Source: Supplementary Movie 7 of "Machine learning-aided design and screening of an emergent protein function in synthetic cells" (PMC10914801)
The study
The authors use a machine-learning model to generate variants of the bacterial protein MinE, which works with MinD in placing the division site. They screen the variants computationally, then in lipid droplets, then in living Escherichia coli lacking their own minD and minE genes (strain HL1).

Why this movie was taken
It is the wild-type control for the tests in living cells. The ΔminDE cells carry a plasmid encoding wild-type MinE and MinD fused to mGreenLantern, induced with 50 µM IPTG. Green shows where MinD is; MinE itself is not labelled. Live cells lie on an agarose pad at room temperature and are imaged by confocal microscopy (40x water objective, 488 nm excitation). There is a single panel with many cells in the field. Frames are 5 s apart; the printed clock (mm:ss) runs from 00:00 to 06:05. Scale bar 10 µm.

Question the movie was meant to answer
How is MinD distributed inside cells that have wild-type MinE, and does that distribution change over time?

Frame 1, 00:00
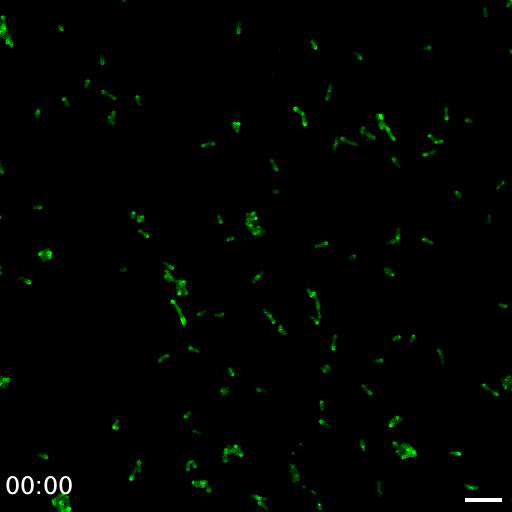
MinD is an ATPase that, with ATP bound, dimerises and grips the inner membrane through an amphipathic helix. MinE, unlabelled here, binds this membrane-bound MinD and triggers ATP hydrolysis, so MinD falls into the cytosol, exchanges its nucleotide and rebinds where MinE is scarce. In normal *E. coli* this feedback carries MinD from pole to pole, typically within about a minute. MinC, still encoded by these ΔminDE cells, rides on MinD and inhibits FtsZ, so its time-averaged minimum at midcell is where the division ring can form. The experiment asks whether plasmid-supplied wild-type MinE restores this cycle, setting the standard for the designed variants.

At this moment MinD-mGreenLantern is unevenly spread within many cells: several short rods are brighter toward one end, while others show signal at both ends or along their length. The longest cell near the central clusters has bright ends joined by a fainter body. That mixture is what unsynchronised oscillators caught at different phases would give, but a single frame cannot separate it from static polar patches, and packed clusters hide individual poles. Brightness also differs between cells, probably partly from uneven plasmid expression, though focus could contribute. The test is whether the bright pole empties as the opposite one fills.

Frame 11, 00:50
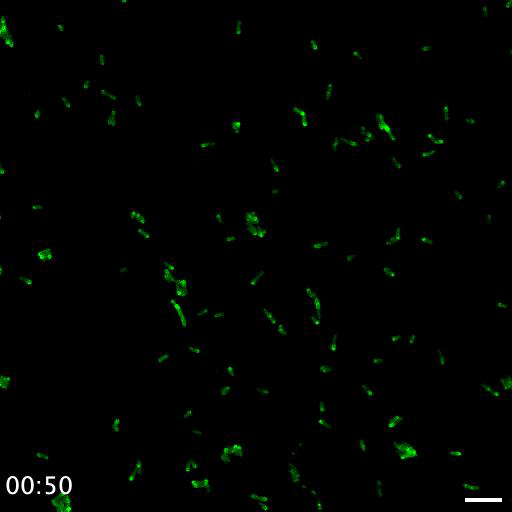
MinD is changing poles inside individual cells, so the static polar patches left open earlier no longer explain these cells. In one isolated rod MinD marks one pole at the start, sits at the opposite pole by about 25-35 s and is back where it began at 00:50, roughly one full cycle. The long cell beside the cluster starts with a small cap at its cluster-facing tip and a larger zone toward its far end. The cap is gone by about 10 s, the far zone lasts to about 30 s, and from 35 s MinD sits in the half facing the cluster, where its zone is weakening by 00:50.

The cells stay put while the signal moves, and new synthesis could not relocate it this fast. The likely cause is unlabelled MinE stripping MinD from the occupied pole, with the released MinD rebinding at the other. Cells run out of phase, as expected if each oscillates independently. In a longer chain, MinD alternates between ends and middle, suggesting extra oscillating zones, or adjoining cells that cannot be resolved.

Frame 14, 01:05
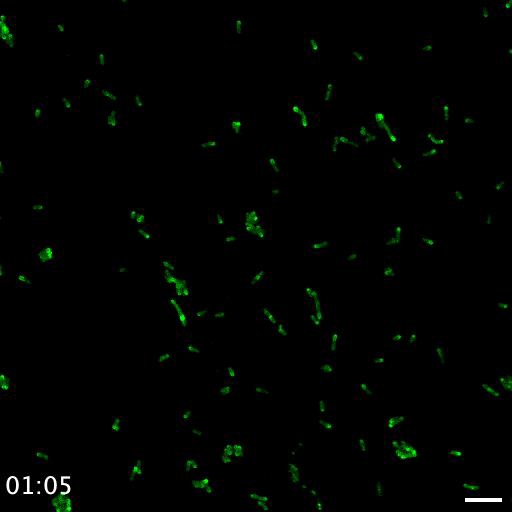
MinD completes further pole switches, and their timing separates a gradual phase from an abrupt one. In the isolated rod above the central cluster, MinD occupies the lower half at 00:50, is drawn into a smaller cap at that tip by 01:00, and by 01:05 the opposite pole is brighter. A rod above and to its left also reverses late in the interval, whereas one to the right of the cluster keeps MinD at the same pole for all 15 s, as expected of oscillators out of phase.

The shrinking cap fits MinE, known from other work to gather at the MinD zone's rim (PMC1484588), stripping it toward the pole. Released MinD probably rebinds cooperatively at the far pole, making the final transfer fast, though 5 s sampling cannot resolve it.

In the longer chain, MinD leaves the middle and accumulates at both ends, repeating the earlier alternation. The long cell beside the lower cluster instead carries two zones at once: a small cap at its cluster-facing tip from 00:55, fading by 01:05, and a stronger band short of its far pole. Two simultaneous zones suggest that this cell can fit more than a simple pole-to-pole pattern.

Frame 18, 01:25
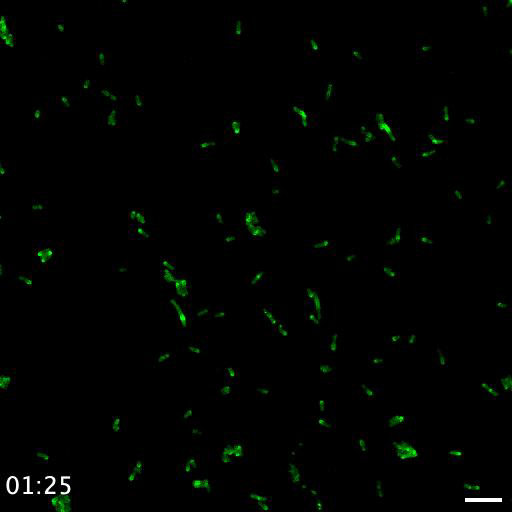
MinD keeps cycling, and the rod above the central cluster now shows how long one polar stay lasts. MinD holds this rod's upper pole from 01:05, shrinks to a small tip cap by 01:15-01:20 and fills the lower half by 01:25. MinD previously entered that lower half at about 00:45, so the period is about 40 s, with roughly 20 s at each pole. A slow retreat followed by a quick transfer again fits MinE stripping the cap faster than MinD can rebind there. The rod right of the cluster shifts MinD to its other end around 01:10-01:15, then holds it.

In the longest chain, MinD stays at both ends until about 01:20, then occupies the middle, and the hooked chain below also fills its middle by 01:25. This supports repeating end-middle oscillation, though unresolved cell boundaries remain possible.

The long cell beside the lower cluster keeps its band in place for all 20 s, so a zone merely caught while being built is less likely; a slower oscillation or a second wavelength remains possible.

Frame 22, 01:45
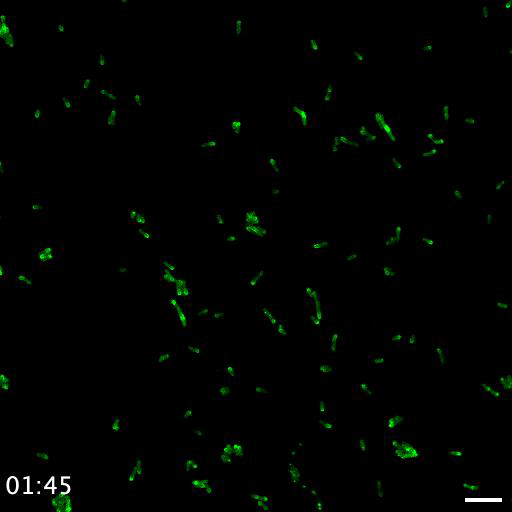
MinD keeps cycling, and several rods complete a reversal in this interval. The rod above the central cluster holds MinD in its lower half until about 01:35, then has it mainly at the upper pole by 01:45. Upper-pole occupancy therefore recurs after roughly 35-40 s, matching its earlier period. A rod below the hooked chain shows the switch clearly: MinD draws into its lower tip by 01:35, is still there at 01:40, and occupies the upper half at 01:45. This repeat fits MinE eroding the old zone before freed MinD rebinds cooperatively opposite.

The hooked chain's middle zone narrows as MinD builds at its outer ends from about 01:35, though its body keeps some signal.

The long cell beside the lower cluster finally changes: its persistent band weakens after 01:35 while MinD gathers at the cluster-facing end. The band was therefore a long-lived part of a dynamic pattern rather than a fixed deposit, probably because released MinD takes longer to establish a distant zone in a longer cell.

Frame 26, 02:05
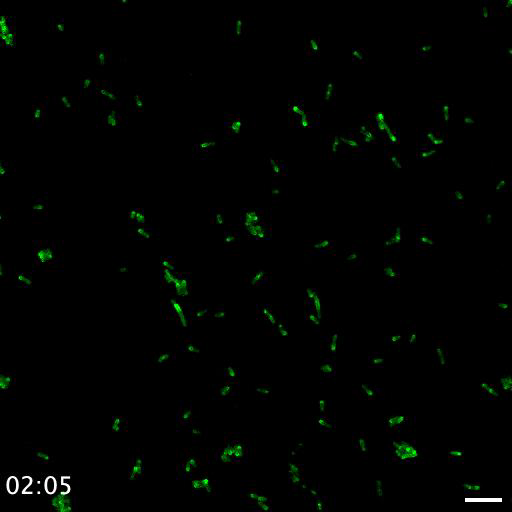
MinD reverses again across the field, and the cycle repeats at a steady pace. The rod above the central cluster keeps MinD at its upper pole until about 01:55, spreads it by 02:00 and has it at the lower pole by 02:05, about 40 s after the same occupancy at 01:25. The rod right of the cluster also reverses, showing MinD at both ends around 01:55 before the new pole dominates. That overlap fits released MinD seeding the far pole while MinE is still clearing the old one.

The hooked chain holds MinD at its ends until 01:55, then refills its middle by 02:05, while the longest chain does the opposite. The hooked chain's body has refilled its middle about every 40 s, like the short rods, but the longest chain's middle was last filled about 55 s after the time before, so it runs more slowly. An end-middle rhythm could come from several zones in shared cytoplasm or from abutting cells whose phases happen to match; timing alone does not decide.

The long cell beside the lower cluster has now lost its band, and MinD fills its cluster-facing half, so it too oscillates, but more slowly.

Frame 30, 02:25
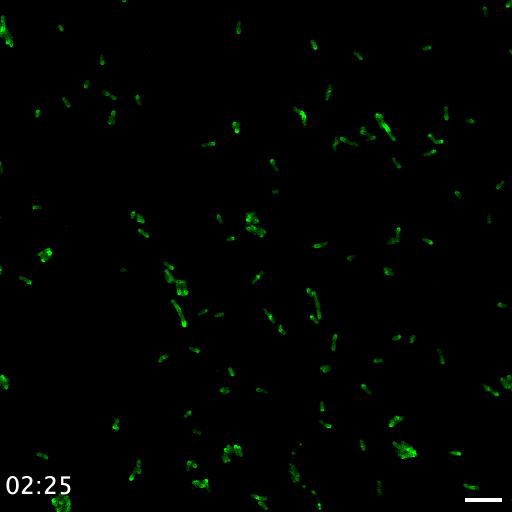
MinD in the long cell beside the lower cluster has now crossed to the far pole, so this cell does oscillate along its length. MinD holds the cluster-facing half until about 02:10, spreads along the body and caps the far tip by 02:20-02:25. It had been gathering at the cluster-facing end since 01:45, giving a stay of roughly 30-35 s, against about 20 s per pole in the short rods. Released MinD probably needs longer to diffuse and build a zone that far away.

The rod above the central cluster returns MinD to its upper pole by 02:25, 40 s after the same state at 01:45, so its timing stays regular.

MinD fills the middle of the longest chain and of the bent chain left of it, while the hooked chain shifts it from middle to ends. In the lower cluster, though, two side-by-side cells gain lower caps together. Neighbours can therefore be in phase, at least briefly, so chain symmetry alone does not prove shared cytoplasm.

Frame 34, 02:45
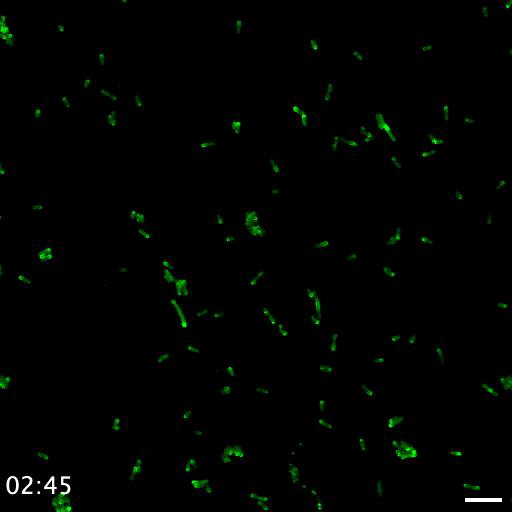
MinD completes another round of pole switches, and three rods catch different stages of the transfer. In the rod below the hooked chain, MinD shrinks to an upper-tip cap by 02:35-02:40 and occupies the lower half at 02:45. The outer of the two short rods beside the long cell spreads its MinD at 02:40 and has it at the opposite pole by 02:45. Another, below and right of the central cluster, shows both ends at 02:40, then mainly the new one. This overlap again fits released MinD rebinding opposite while MinE finishes clearing the old zone.

The rod above the central cluster has MinD in its lower half at 02:45, 40 s after the same state at 02:05. The long cell still holds its far-tip cap, consistent with its slower rhythm.

The bent chain moves MinD from its middle to its upper end only; its lower end is still dim at 02:45. Its two ends are therefore not switching together, which would fit two abutting cells. The hooked chain refills its middle. The lower cluster's side-by-side cells keep their caps until 02:40, then lose them together, so they stay in phase through another step. This could be similar periods rather than coupling.

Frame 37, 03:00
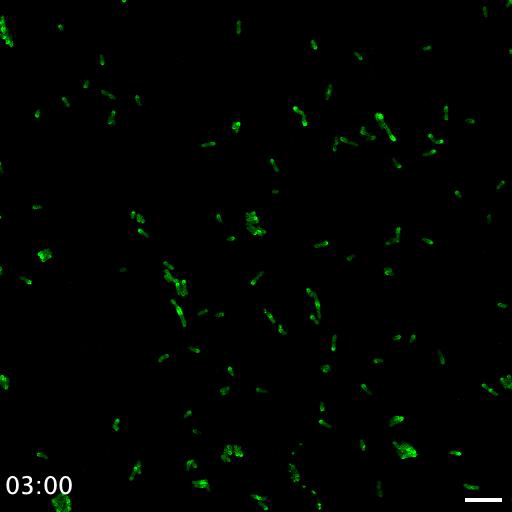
MinD in the long cell beside the lower cluster leaves the far pole but does not simply cross to the other end. Its far-tip cap, held since about 02:20, persists to 02:50 and is gone by 02:55, when MinD lies along the body and at the cluster-facing tip; by 03:00 it is strongest in a band near the middle. The return of an internal band suggests that this cell switches between pole-to-pole and multi-zone patterns, probably because its length lies near the limit for a second wavelength.

In the rod above the central cluster, MinD retreats into a lower-tip cap by 02:55 and is brighter at the upper pole by 03:00, about 35 s after the matching state at 02:25. A rod farther up and to its left also reverses, while one to the right of the cluster keeps the same pole.

The longest chain again moves MinD from middle to ends. The lower cluster's side-by-side cells form upper caps together by 02:55, so they remain in phase.

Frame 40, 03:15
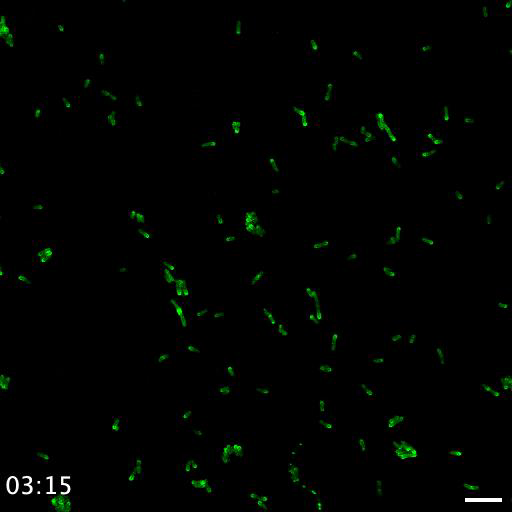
MinD reverses in several more cells, and the step from a tip cap to signal at both poles recurs. The rod right of the central cluster keeps MinD at one end, narrows it to a tip by 03:10 and has both ends marked at 03:15, so the far zone starts before the old one is cleared. The rod below the hooked chain shifts MinD from its lower half to its upper tip by 03:05. It also held the upper half at 01:45, 80 s earlier, consistent with two cycles of about 40 s.

The lower cluster's side-by-side cells lose their upper caps around 03:05 and gain lower caps by 03:10, about 45 s after the previous ones. They remain in phase, though matched periods could still explain this.

The hooked chain empties its middle and refills its ends after 03:05. In contrast, the long cell keeps its middle band for all 15 s. MinD may be leaving and rebinding within that zone, but steady brightness cannot show this turnover.

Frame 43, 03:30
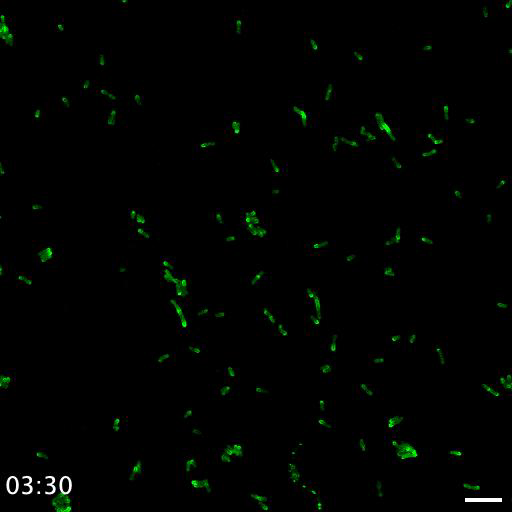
MinD leaves the long cell's middle band and moves to its far pole: the band persists to about 03:20, weakens by 03:25, and by 03:30 the far tip is brightest while the body keeps some signal. So this internal zone, like the earlier one, was long-lived but not fixed, probably because MinE eventually clears it and freed MinD rebinds at the tip.

In the rod above the central cluster, MinD switches from the upper pole to the lower half by 03:20 and draws toward that tip by 03:30, again about 40 s after the matching state. The rod right of the cluster resolves its two-ended stage into one dominant pole by 03:20, then holds it.

The longest chain moves MinD from ends to middle, and the hooked chain refills its body by 03:30. In the bent chain only the lower part switches, drawing MinD from the lower end toward the bend by 03:25; the upper part already held it there. The two parts again act at different times, as separate cells would.

The lower cluster's side-by-side cells now appear to fall out of step: one has an upper cap at 03:30 while its neighbour keeps MinD low. That favours independent oscillators with similar periods over coupling.

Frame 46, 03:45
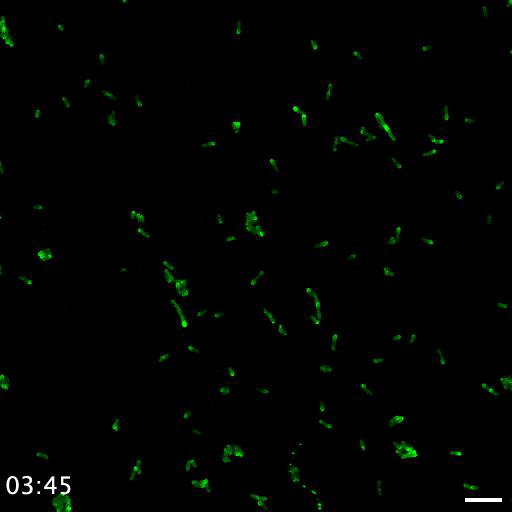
MinD completes another set of reversals, and several rods hand it over within about 10 s of narrowing their old cap. In the rod below the hooked chain, MinD draws into the lower end by 03:35, spreads along the body at 03:40 and holds the upper half at 03:45, 40 s after its stay there at 03:05. The rod right of the central cluster likewise switches ends around 03:40, and the rod above the cluster regains upper-pole MinD by 03:45. This regularity suggests that MinE clearance and MinD rebinding stay well balanced.

The bent chain moves MinD to its upper end, while its lower part keeps a zone just below the bend and its lower end stays dim, so the two parts remain out of step. The longest chain still holds its middle zone.

The long cell keeps its far cap while its body dims, consistent with its slower polar phase. The lower cluster's side-by-side cells now sit in opposite phase: one has MinD at its upper pole and the other at its lower pole by 03:45. Two touching cells that drift from matched to opposite phase must be oscillating independently, each at its own pace.

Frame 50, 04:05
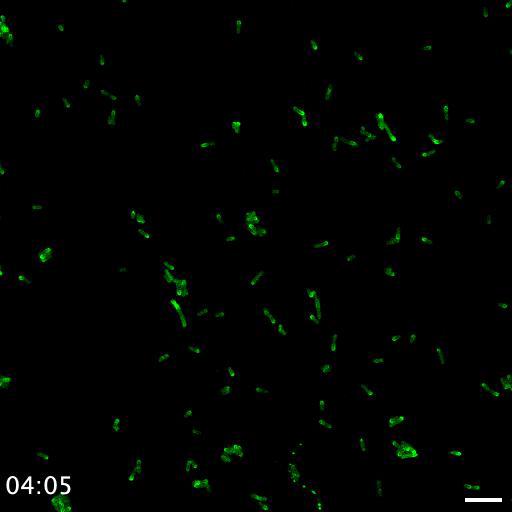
MinD in the long cell beside the lower cluster makes a direct pole-to-pole transfer this time, without the middle band that followed its last departure from the far pole. The far cap persists until about 03:55, when a small zone is already visible at the cluster-facing tip. That tip strengthens by 04:00, and MinD fills most of that half by 04:05, leaving dimmer signal beyond. The same cell has thus taken two routes out of one pole, supporting a length where both patterns are possible. Released MinD probably settles at whichever MinE-poor site grows first.

The rod above the central cluster keeps its upper cap until 04:00 and has MinD in its lower half at 04:05. Matching states at 01:25, 02:05 and 02:45 give four cycles in 160 s, so its mean period is still about 40 s. The rod farther up and to its left spreads MinD at 04:00, then reverses.

The longest chain finishes clearing its middle into end zones by 03:55. The rod right of the central cluster narrows its MinD without yet switching.

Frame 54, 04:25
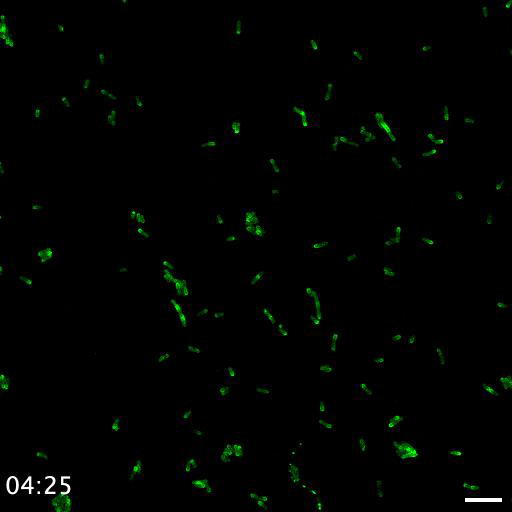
MinD reverses again in several rods, with the old zone usually narrowing before the opposite pole takes over. The rod right of the central cluster marks both ends at 04:10, then keeps MinD at its new pole. The rod above the cluster holds MinD in its lower half until about 04:15, draws it into the lower tip by 04:20 and shows both ends at 04:25. Farther up and to its left, another rod narrows its cap by 04:15, spreads MinD at 04:20 and has it mainly at the other end by 04:25, about 20 s after its last reversal, or half a cycle.

In the long cell beside the lower cluster, MinD stays in the cluster-facing half until about 04:20, then splits into two internal zones about a third of the cell length in from each end. Neither is at a pole. MinE is probably clearing the old zone while released MinD seeds the new one, which lies where the long-lived band stood around 01:00-01:35.

The longest chain keeps its end zones until 04:20, then strengthens its middle. The hooked chain fills its body by 04:15 and rebuilds its ends from 04:20, so multi-zone cycling persists.

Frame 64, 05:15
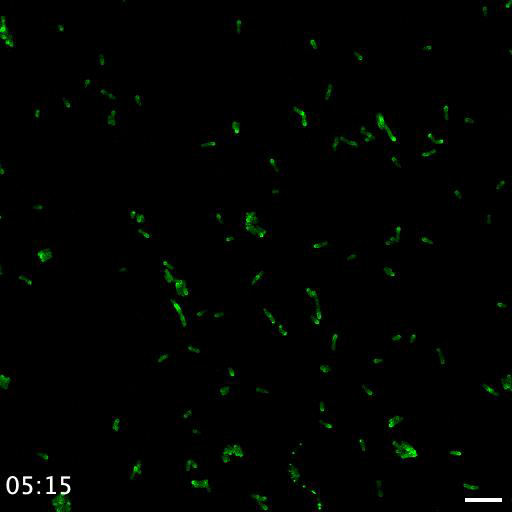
MinD is still cycling with no sign of slowing more than five minutes in. Each cycle spends ATP, so these cells are evidently still supplying enough for MinE-stimulated hydrolysis and rebinding. The rod above the central cluster has MinD at its upper pole at 04:35-04:40, in its lower half at 04:50 and back at the upper pole by 05:15, again about 40 s per cycle. The rod right of the cluster moves MinD to its other end by 04:40, marks both ends at 05:00 and returns it by 05:05. That repeats the brief overlap expected if a new zone nucleates before MinE clears the old one.

In the long cell beside the lower cluster, the two zones seen at 04:25 resolve in favour of the far one, which stays short of the pole from 04:30 to about 05:05. A cap joins it at the cluster-facing tip from about 04:50, and by 05:15 MinD lies mainly in the half facing the cluster. This stay of roughly 35-40 s again exceeds the short rods' half-cycle.

The longest chain holds MinD in its middle from 04:25 to about 04:55 and restores its ends by 05:00-05:15. Its middle had last filled about 65 s earlier, at 03:20, so its end-middle cycle is clearly slower than the short rods'.

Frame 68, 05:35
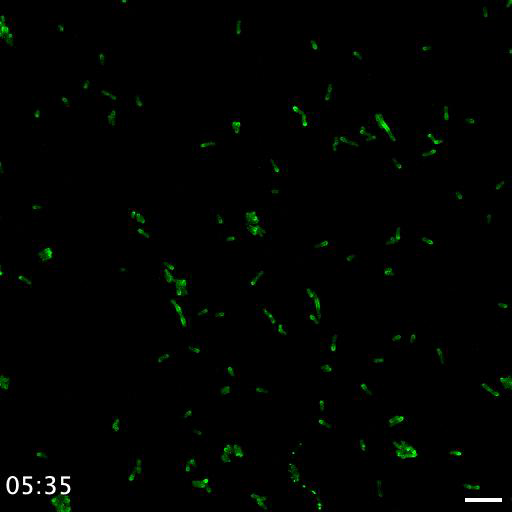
MinD completes another half-cycle in the short rods. The rod above the central cluster keeps it at the upper pole until about 05:20 and has it in the lower half from 05:25, again near 40 s after the matching state at 04:50. The rod right of the cluster narrows its old zone to a tip by 05:25 and favours the other end by 05:35. The rod below the hooked chain also reverses after 05:25. MinE is probably still clearing each zone as freed MinD rebinds opposite.

The longest chain and the hooked chain both shift MinD from ends to middle, although they were in opposite phases at 02:05, so each keeps its own rhythm. In the longest chain's refilled middle, MinD lines the edges of the body, as expected for membrane-bound protein.

The long cell beside the lower cluster holds MinD toward the cluster until about 05:30, then shows a second zone near its far tip, so transfer is probably under way.

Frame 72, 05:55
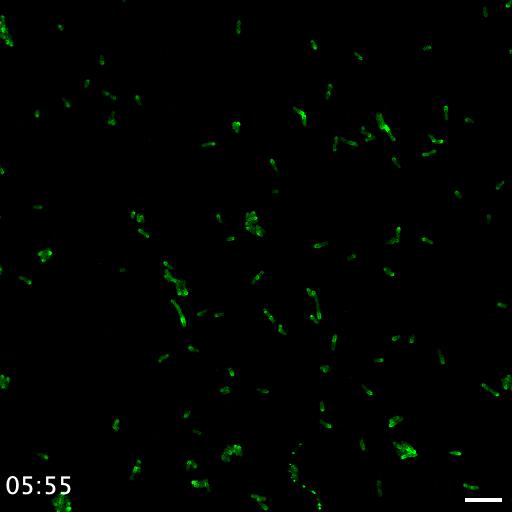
MinD completes another round of reversals near the end of the recording. In the rod right of the central cluster, MinD narrows to one tip by 05:45, marks both ends at 05:50 and favours the opposite end at 05:55. The rod below the hooked chain does the same in parallel. New zones probably nucleate before MinE clears the last of the old cap. The rod above the central cluster regains upper-pole MinD by about 05:50, still roughly 40 s after its previous visit.

The long cell beside the lower cluster settles its two-zone stage: from about 05:45 MinD concentrates in a zone toward the far end, though centred short of the tip, and remains there at 05:55. The second zone seen at 05:35 was therefore an early step of transfer.

The hooked chain empties its middle into end zones by 05:50-05:55, while the bent chain shifts MinD from ends to middle. Each keeps its own phase, so MinD cycling is sustained without field-wide synchrony.

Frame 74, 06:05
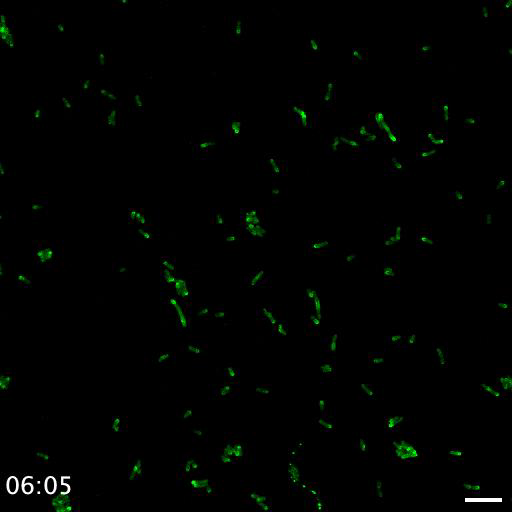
MinD is still changing poles in the final frames, so the cycle lasts the whole six minutes without visible damping. The rod above the central cluster holds MinD at its upper pole through 06:00 and is caught moving it into the lower half at 06:05, again about 40 s after the same switch at 05:25. The rod right of the cluster keeps its pole.

In the long cell beside the lower cluster, MinD seeds the cluster-facing tip by 06:00 and brightens there by 06:05 while the far zone, which sits short of the pole, fades. A tip cap paired with this off-pole zone was also its arrangement at 00:00. MinD leaves the longest chain's middle for its ends, as the hooked chain refills its body.

The string of fixed puncta near the lower edge does not cycle and is probably aggregate or dead material.

Plasmid-supplied wild-type MinE is thus compatible with robust, unsynchronised MinD oscillation. MinE's role is inferred, since it is unlabelled and no MinE-free cells are shown; division itself was not followed.

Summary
MinD-ATP binds the inner membrane cooperatively. In earlier work, MinE gathers at the rim of the MinD zone and triggers its release (PMC1484588), and MinD rebinds where MinE is scarce. The movie fits this cycle. From 00:00, MinD sits unevenly in many rods, and by 00:50 individual rods have moved it to the opposite pole and back. About 43 of 51 isolated short rods cycle clearly from end to end, most with periods of 32-43 s (median about 36 s) and longer ones more slowly; the rod above the central cluster repeats every 40 s (lower-half MinD at 01:25, 02:05, 02:45, 04:05). A reversal often begins as the old zone narrows to a tip, followed by signal at both poles (03:15, 05:50), probably because released MinD nucleates a new zone before MinE finishes clearing the old one. Longer bodies alternate MinD between middle and ends, the longest with a period near 60 s. The long cell beside the lower cluster also takes about a minute per round and changes pattern. Cells keep separate phases, and cycling continues to 06:05 without damping. By carrying the division inhibitor MinC, such cycling normally protects the poles from division, but MinC, FtsZ and division were not followed here.

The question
In cells with wild-type MinE, MinD concentrates in polar zones or, in longer bodies, in alternating middle and end zones, and this distribution changes repeatedly. The movie answers this clearly for resolvable cells. The 00:25–01:05 frames show a full pole-to-pole cycle, 01:25–02:05 show its repeat, and 05:25–06:05 show it persisting. The longest chain has MinD at its ends at 00:00, 03:00 and 06:05, but in its middle at 01:45 and 04:25. The answer is only partial for packed clusters and dim cells. The movie alone does not prove that MinE drives the cycle, since MinE is unlabelled and no MinE-free cells are shown. In the companion movies, MinD with an inactive designed variant coats droplets evenly, while the active variant v25 cycles MinD in cells at a similar pace (median about 41 s).

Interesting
The long cell (about 8 µm) switches patterns: a cap paired with an off-pole zone at 00:00, 00:55 and 06:05, a middle band at 03:15, two internal zones at 04:25 and a direct pole-to-pole transfer around 04:00. MinD crosses every point along it, so it is probably one cytoplasm. Its length may lie between those that favour one and two wavelengths; earlier work finds a doubled, middle-to-poles pattern in filaments near 10 µm (PMC1484588). I am confident of the switching, less so of the cause. Imaging many filamentous cells with a membrane dye would relate pattern to length and reveal septa.

The longest chain (about 9 µm) keeps its two ends in step for six cycles of about 60 s, a pace unlike most short rods. That favours several zones in shared cytoplasm, but two matched neighbours would look alike; confidence is moderate. The bent chain differs: its two ends cycle at about 54 and 65 s and drift apart, so it is probably two cells. Photobleaching MinD in one segment would test whether the cytoplasm is continuous.

The lower cluster's side-by-side cells were in opposite phase at 00:20–00:35, matched from about 02:25 to 03:10 and opposite again by 03:45. Their periods, about 49 and 41 s, explain this drift without coupling, so contact does not synchronise this pair. Tracking phase in more separated and touching pairs would show whether that is general.

